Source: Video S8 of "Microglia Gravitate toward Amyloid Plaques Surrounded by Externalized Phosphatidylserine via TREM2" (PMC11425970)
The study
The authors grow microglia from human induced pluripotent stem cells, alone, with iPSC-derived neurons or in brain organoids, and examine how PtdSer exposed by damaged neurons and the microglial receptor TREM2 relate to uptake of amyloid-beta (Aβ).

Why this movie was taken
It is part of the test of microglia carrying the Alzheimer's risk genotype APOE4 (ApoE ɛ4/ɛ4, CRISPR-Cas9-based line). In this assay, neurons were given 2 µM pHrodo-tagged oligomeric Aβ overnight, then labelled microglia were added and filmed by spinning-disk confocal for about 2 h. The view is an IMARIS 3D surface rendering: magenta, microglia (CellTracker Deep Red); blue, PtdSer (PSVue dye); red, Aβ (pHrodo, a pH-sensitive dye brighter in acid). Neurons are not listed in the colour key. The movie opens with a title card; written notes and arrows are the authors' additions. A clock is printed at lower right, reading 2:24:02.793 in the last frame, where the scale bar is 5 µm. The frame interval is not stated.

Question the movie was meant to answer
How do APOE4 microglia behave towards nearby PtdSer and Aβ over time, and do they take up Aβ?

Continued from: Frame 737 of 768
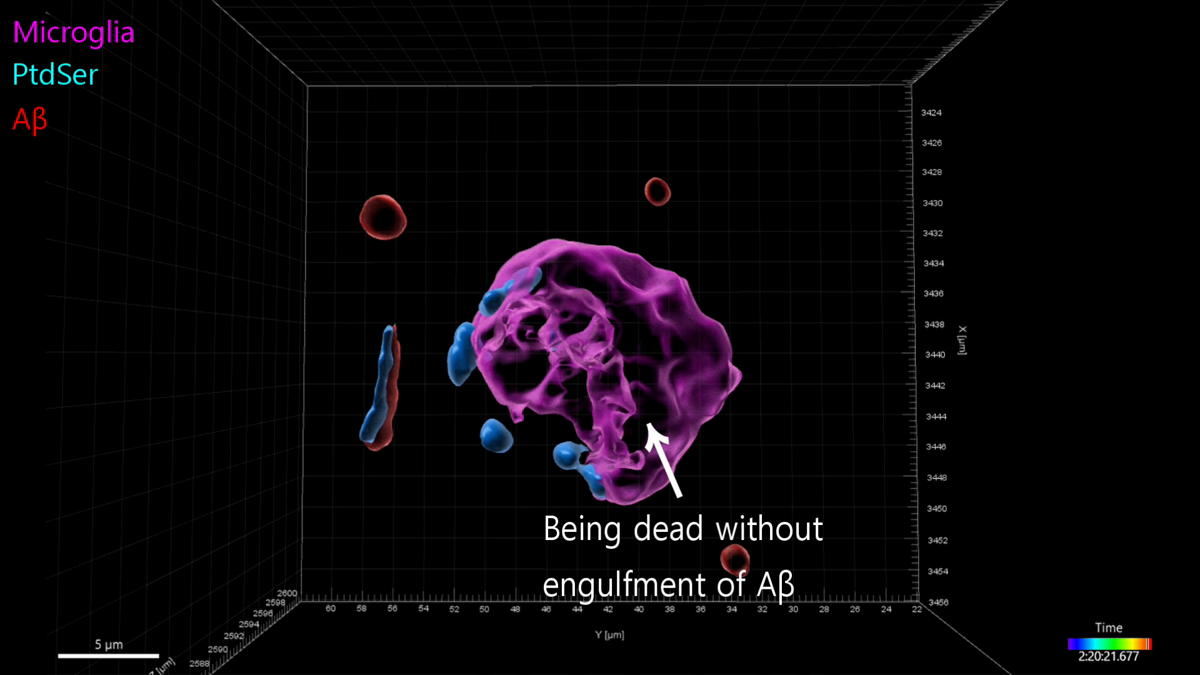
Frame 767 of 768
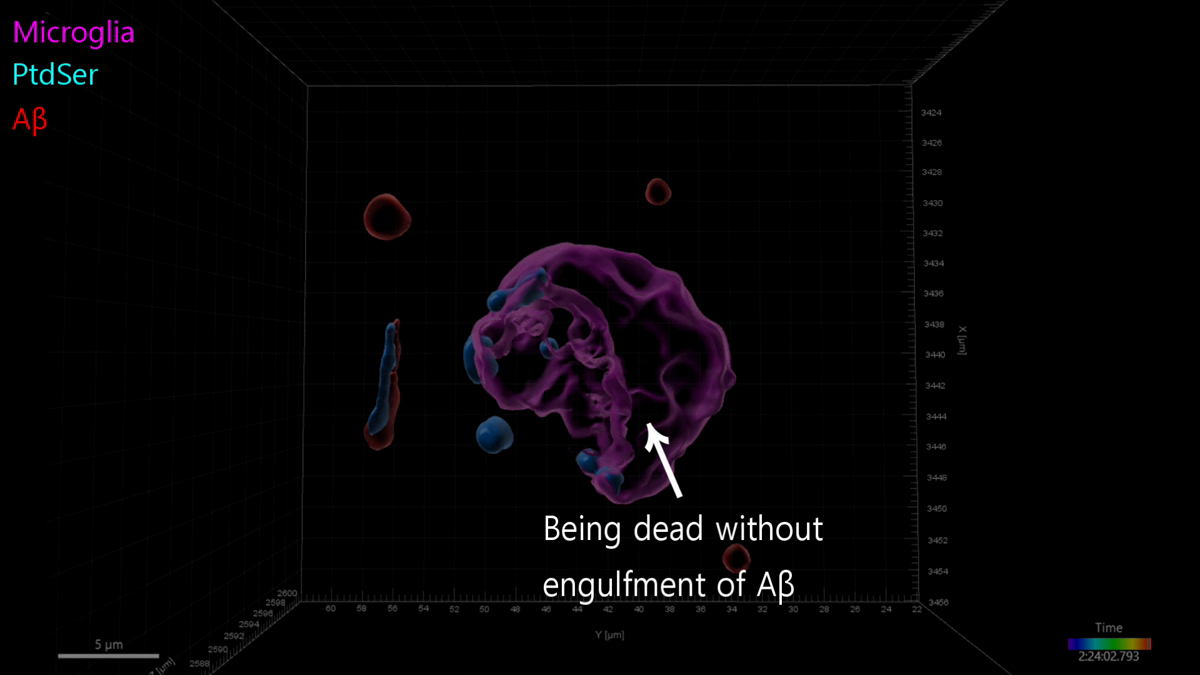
The APOE4 microglion ends the recording immobile and still without visible Aβ inside it. From 2:20:21 to 2:24:02 its ruffled far margin barely changes, while the CellTracker-positive web around the opening simplifies into a smoother strut. The opening does not clearly keep widening, so slow loss or settling of cytoplasm is more likely than sudden rupture. The later dimming is the video's fade-out.

Two PSVue-positive clusters at the flank shift inward by about half a micrometre and again overlap the remaining margin, as they had at 2:13:01 before moving out. This is swaying rather than lasting inward transport, but it suggests that they hang on the cell's membrane. The rounded one beside them stays put, so it may be detached debris rather than former cell edge, as I suggested earlier.

The target keeps its PSVue, but its pHrodo-Aβ is down to a narrow, uneven strip, still about 3.6 µm from the cell. This microglion approached twice without forming a visible cup, then stopped moving and lost part of its outline. That fits defective engulfment, but one failing cell without a matched APOE3 control cannot separate genotype from ill health.

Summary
Damaged neurons expose PtdSer, an "eat-me" signal that microglia normally recognize, enclose by actin-driven cup formation and pass to acidic compartments. Here one APOE4 microglion began about 9 µm from a target already carrying pHrodo-Aβ; PSVue became visible on the target by about 15 min. The cell crawled past while the target itself moved about 3.5 µm, then approached to about 1 µm between 25:43 and 33:07, retreated by 36:47 and returned by 51:34. It never formed a visible cup, although its margin kept ruffling and blebbing. Small pHrodo-Aβ particles overlapped or touched it, one of them at 40:29, 51:34 and 58:58, but were left outside. PSVue-positive clusters appeared within its outline at 33:07 and spread into a broken ring by 44:10, without visible pHrodo-Aβ; from 1:21 most of this signal switched off and on as a unit, and it was last seen at 1:43. After the second approach the cell stopped migrating. Its projected area fell from about 190 to 160 µm² by 1:06 and 140 µm² by 1:50, while a CellTracker-bounded meshwork, first seen at 47:53, spread inside it. By 2:09:16 a low-CellTracker cavity had opened through its target-facing flank, which suggests but does not prove dying. At 2:24:02 the target remained separate and no Aβ was visible inside.

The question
The movie partly answers the question. This APOE4 microglion repeatedly came near PtdSer- and Aβ-bearing material but took up no detectable Aβ. Frames 397 and 469 show the gap and absence of a cup, frames 429 and 487 the two closest approaches, and frame 767 the uneaten target. No firm contact with the large target was resolved, so the failure could lie in sensing, contact or engulfment; the lost small particle points to weak grip as well. Dim Aβ or thin processes below the rendering threshold could be missed. In the paper's TREM2 isogenic-control movie, by contrast, several microglia hold pHrodo-Aβ with PSVue. But its 5 h 44 min film of APOE4 microglia shows Aβ signal building up with or without added PtdSer, so uptake is not simply absent in this genotype. Reduced, rather than absent, uptake also fits a preprint in which APOE4 iPSC microglia took up less pHrodo-tagged fibrillar Aβ than APOE3 cells over two days (PMC13622849). The authors' "dead" label is plausible but lacks a viability dye. One ailing cell, without matched APOE3 controls, cannot show that APOE4 caused the failure.

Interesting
First, PSVue signal rose in the microglion more than an hour before its margin opened, and just before it stopped migrating and began to shrink. The cell may have exposed its own PtdSer, perhaps marking itself for removal. Internal dye or earlier-eaten debris could also explain it: in the paper's uptake movie (Video S4), PSVue patches within a microglion are read as engulfed PtdSer, and pHrodo-Aβ then appears with them, as it never does here. Confidence is moderate for the rise, low for the cause. Annexin V with a viability dye and LAMP1 would separate these options.

Second, the cell blebbed mainly on its far and lateral sides while its target-facing side stayed smooth. Its cortex could deform yet failed to build a cup, perhaps because contractility was misdirected. Confidence is moderate for the pattern, low for the mechanism. Live F-actin and myosin imaging, with mild ROCK inhibition in APOE3 and APOE4 cells, would test this.

Third, the target's pHrodo-Aβ outline thinned steadily, from about 2.8 µm wide at 51 min to under 1.5 µm at the end, while a free particle beside it grew from about 0.75 µm across at 18 min to 2.3 µm, arguing against uniform bleaching. Local pH changes or Aβ redistribution, perhaps inside unlabelled neurons, are possible; focus and thresholding make confidence in the cause low. Raw-intensity imaging with pH-insensitive Aβ alongside pHrodo-Aβ would distinguish them.

